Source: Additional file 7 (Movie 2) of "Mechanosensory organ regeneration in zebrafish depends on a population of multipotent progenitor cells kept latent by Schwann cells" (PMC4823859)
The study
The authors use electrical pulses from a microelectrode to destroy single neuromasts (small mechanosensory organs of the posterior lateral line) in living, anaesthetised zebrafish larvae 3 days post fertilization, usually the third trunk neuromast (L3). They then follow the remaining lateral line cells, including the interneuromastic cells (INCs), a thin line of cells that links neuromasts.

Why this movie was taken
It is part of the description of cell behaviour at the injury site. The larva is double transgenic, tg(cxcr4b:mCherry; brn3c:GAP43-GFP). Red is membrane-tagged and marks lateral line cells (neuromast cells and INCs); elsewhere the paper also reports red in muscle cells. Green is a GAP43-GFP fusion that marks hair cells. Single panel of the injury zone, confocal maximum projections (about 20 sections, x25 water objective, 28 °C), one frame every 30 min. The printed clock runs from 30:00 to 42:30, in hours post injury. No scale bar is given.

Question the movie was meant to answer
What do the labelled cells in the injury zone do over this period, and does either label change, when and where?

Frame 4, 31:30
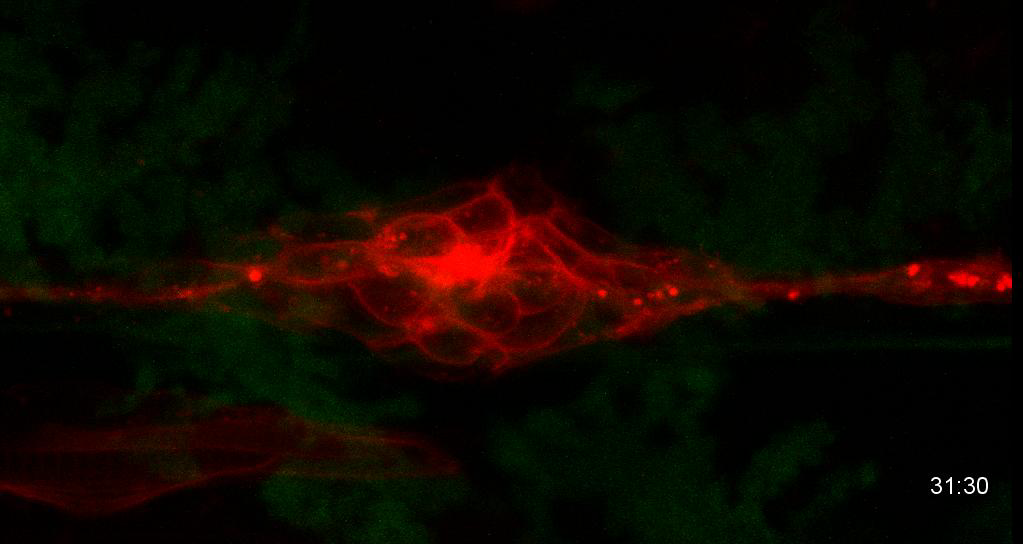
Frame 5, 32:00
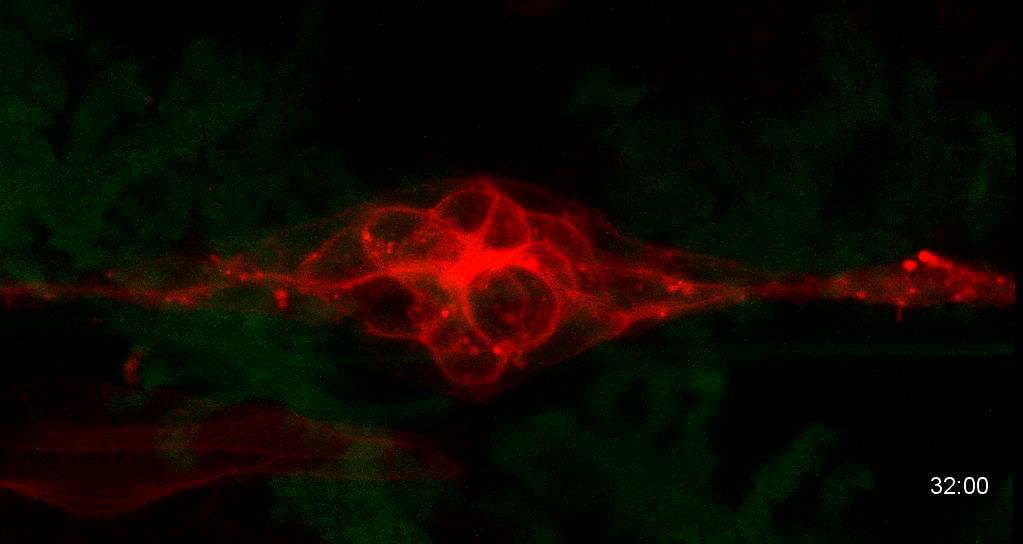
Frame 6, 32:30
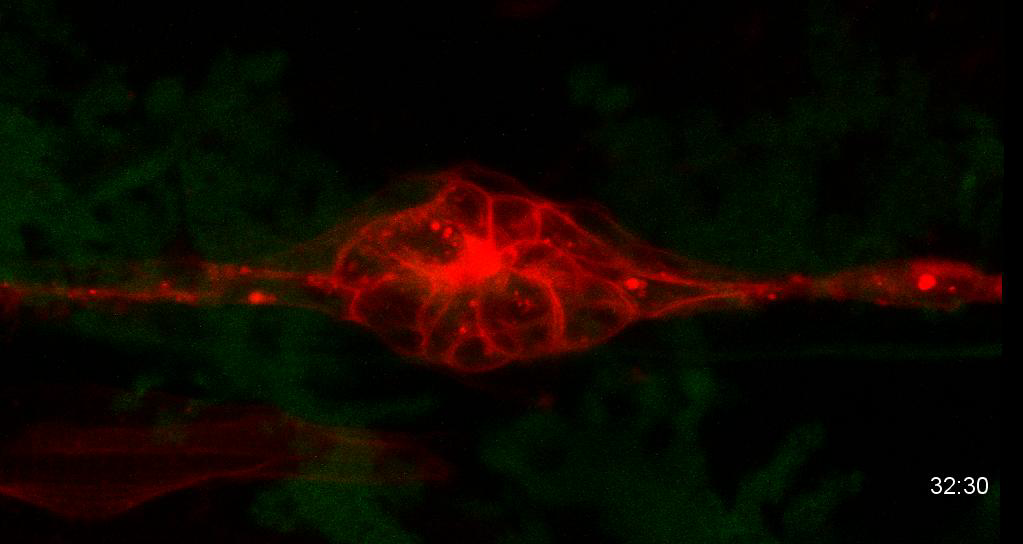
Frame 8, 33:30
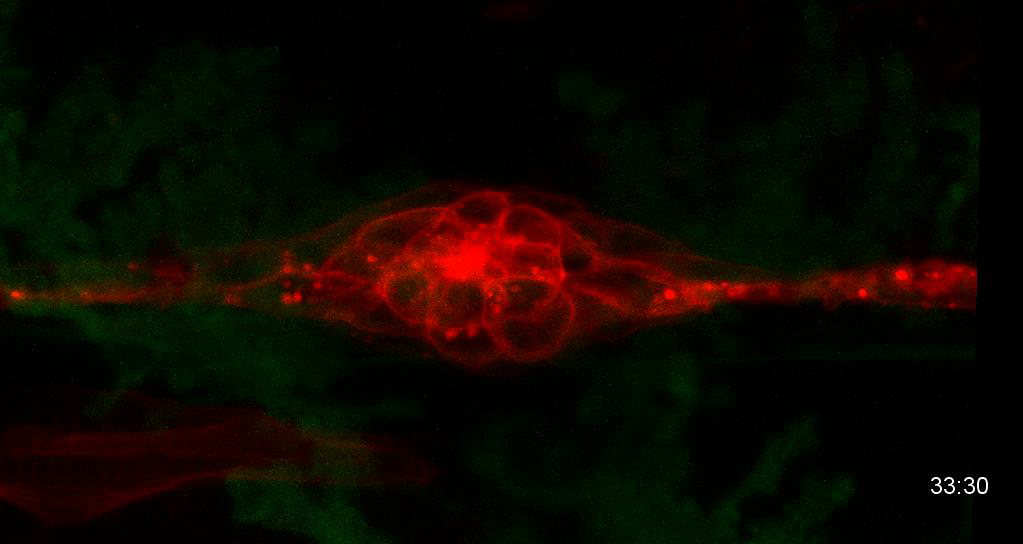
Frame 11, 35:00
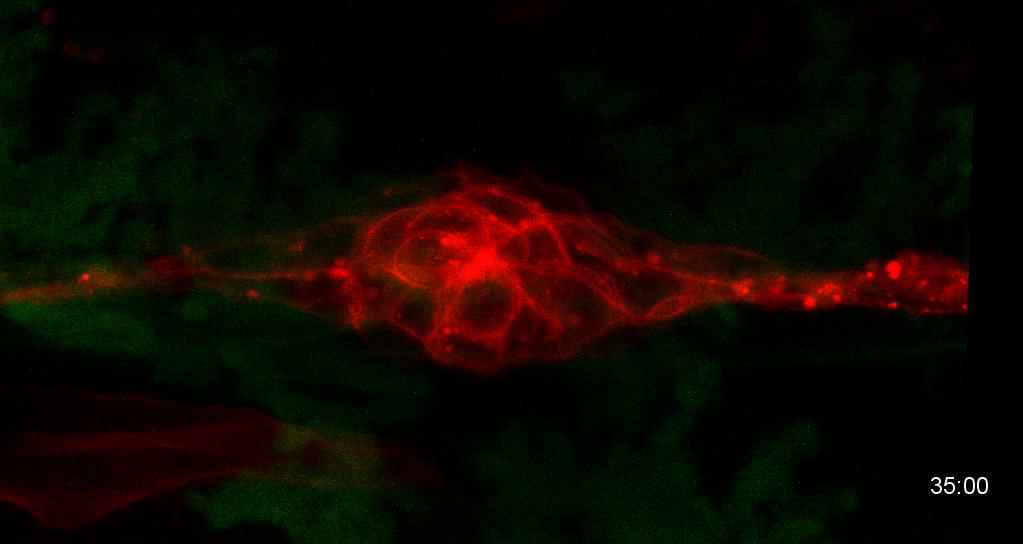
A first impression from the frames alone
The shared membrane focus forms hours before hair cell fate and disperses just before brn3c GFP appears. Seen: an intense mCherry focus with wedge-shaped cells converging on it persists from 30:00 to about 36:00. It shrinks, then breaks into a dim uneven patch at 36:30-37:00. The first clear brn3c GFP appears at 37:30 beside that patch. The notes report that overall organ mCherry holds, which argues against bleaching. Known: primordium rosettes rely on apical constriction. Inference: a regenerating organ may set up an apical centre first, then release or remodel it as a progenitor divides or differentiates there. Loosening might permit fate onset or result from it. GFP reporter delay means true fate choice could come before the loosening.

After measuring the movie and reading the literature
Bright cell hub loosens as hair cells appear
In one regrowing fish sense organ, the bright spot where cells meet is present for about six hours and becomes modestly less compact at about the time the first hair cells light up at that same place, but one flattened movie cannot show whether the structure really opened or was merely seen at another angle.

The test that matters cannot be run: there is one larva, no z data and no apical marker, so the cause of what follows is open.

A neuromast is built as a rosette, whose cells narrow and meet at one point. In this neuromast, regrowing from interneuromastic cells, such a point is plain: a bright mCherry focus with cells converging on it in 13 of 13 frames from 30:00 to 36:00, nearly fixed in place after the first frame.

It then loosens modestly. At 36:30 and 37:00 the focus is 2.1 times the surrounding membrane, against 2.61 (sd 0.17) before, and the brightest pixels scatter more widely. The surrounding ring does not dim, so bleaching alone fails. But the early focus was clipped, and a common clip reduces the dip to about two standard deviations. The visible shrinkage is weaker still: red also falls in muscle, and dimming an early frame removes most of the bright area.

The claim that the focus disperses before hair cells appear is not established. GFP is clear at 37:30 and probably faint at 37:00, so loosening and onset fall within one or two frames. The earlier slip at 35:00-35:30 is within ordinary scatter. GFP starts at the former focus position, not beside it. Afterwards the ratio partly returns but dips again at 38:00 and 39:00, and once a bright round cell is masked 6 of 13 late frames stay below the earlier range. Neither permanent loss nor clean recovery is shown.

The best reading is that the rosette's apical centre begins to rearrange as its first hair cells arrive. It is inferred. It fits intact neuromasts in Fig. 4, which show a small central red ring, the widening of a rosette microlumen to house hair bundles (PMC10820872), and apical protrusion by nascent hair cells (PMC7806267). Against it, no ring is resolved in the movie, and Fig. 1e shows a bright filled centre at 72 hpi. The main rival is a tilt or depth change: the outline bulges and the peak jumps sideways at those frames.

The source paper reports rosette organisation and hair cells arising centrally and apically, but Fig. 2i starts after the event. The nearest paper, PMC9285731, already shows a ZO-1 confirmed central focus in regenerating clusters. What is left as new is timing in one larva. Full z-stacks with an apical marker and an early atoh1a reporter in several larvae would decide it.

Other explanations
1. Depth, tilt or optical change in a maximum projection, about 33%. FOR: muscle red dims by about 29%, the outline bulges downward in frames 13-15 and the brightest point jumps about 60 px between 36:30 and 37:00. AGAINST: the ring does not dim and membranes stay sharp. The test (z-stacks) cannot be run.
2. Loosening is an upstream step that permits hair cell fate (first reader), about 7%. FOR: the ratio starts to slip at 35:00-35:30 (2.54, 2.52), before visible GFP, but those values lie within the baseline scatter, so the lead is not established. AGAINST: brn3c GFP is a late reporter; mcf2lb mutants with poor constriction still make hair cells.
3. A division near the centre displaces the apices, about 10%. FOR: a large rounded cell below the focus in frames 11-14 is replaced by two smaller outlines in frame 15, 1 possible event. AGAINST: not traceable at 30 min in projection, and GFP arises above it.
4. Pure bleaching explains most of the fixed-threshold shrinkage but not the fall in the ratio. Rejected as sole cause.

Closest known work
Nearest: PMC9285731 (opened): in INC clusters regenerating after fin amputation, membrane GFP intensifies at the centre, shown to be a rosette by ZO-1. Same: a central membrane focus in an INC-derived cluster before the organ matures. Differs: other injury and line; no loosening timed against hair cell onset in the passages read.
PMC10820872 (opened): rosette centres are apical constrictions; the microlumen later expands to house hair bundles; mcf2lb mutants still make hair cells. Differs: development, not regeneration.
PMC7806267 (opened): nascent hair cells push protrusions to the apex after division. Differs: 4 dpf neuromasts; no membrane focus measured.
PMC5235355 (opened): Notch maintains rosettes and inhibits hair cell fate. Differs: primordium; no time order in one organ.
No closer study in the searches. Left as new: only the half-hourly timing of a modest loosening beside first brn3c GFP, in 1 larva.

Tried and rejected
Fixed-threshold focus area: uniform dimming reproduces it. mCherry constancy as an argument against bleaching: muscle and cluster red both fall. Pure bleaching: contradicted by the ratio. My own first claim that the focus clearly re-forms: weakened by masking the round cell (6 of 13 late frames low) and by the dips at 38:00 and 39:00. An early lead of 1.5-2 h: within baseline scatter. Duplicated or spliced frames: none, frame-to-frame correlation 0.78-0.90. 'GFP beside the focus': rejected on coordinates. Tracing GFP cells to a division: not possible at 30 min. Other movies cannot test it.

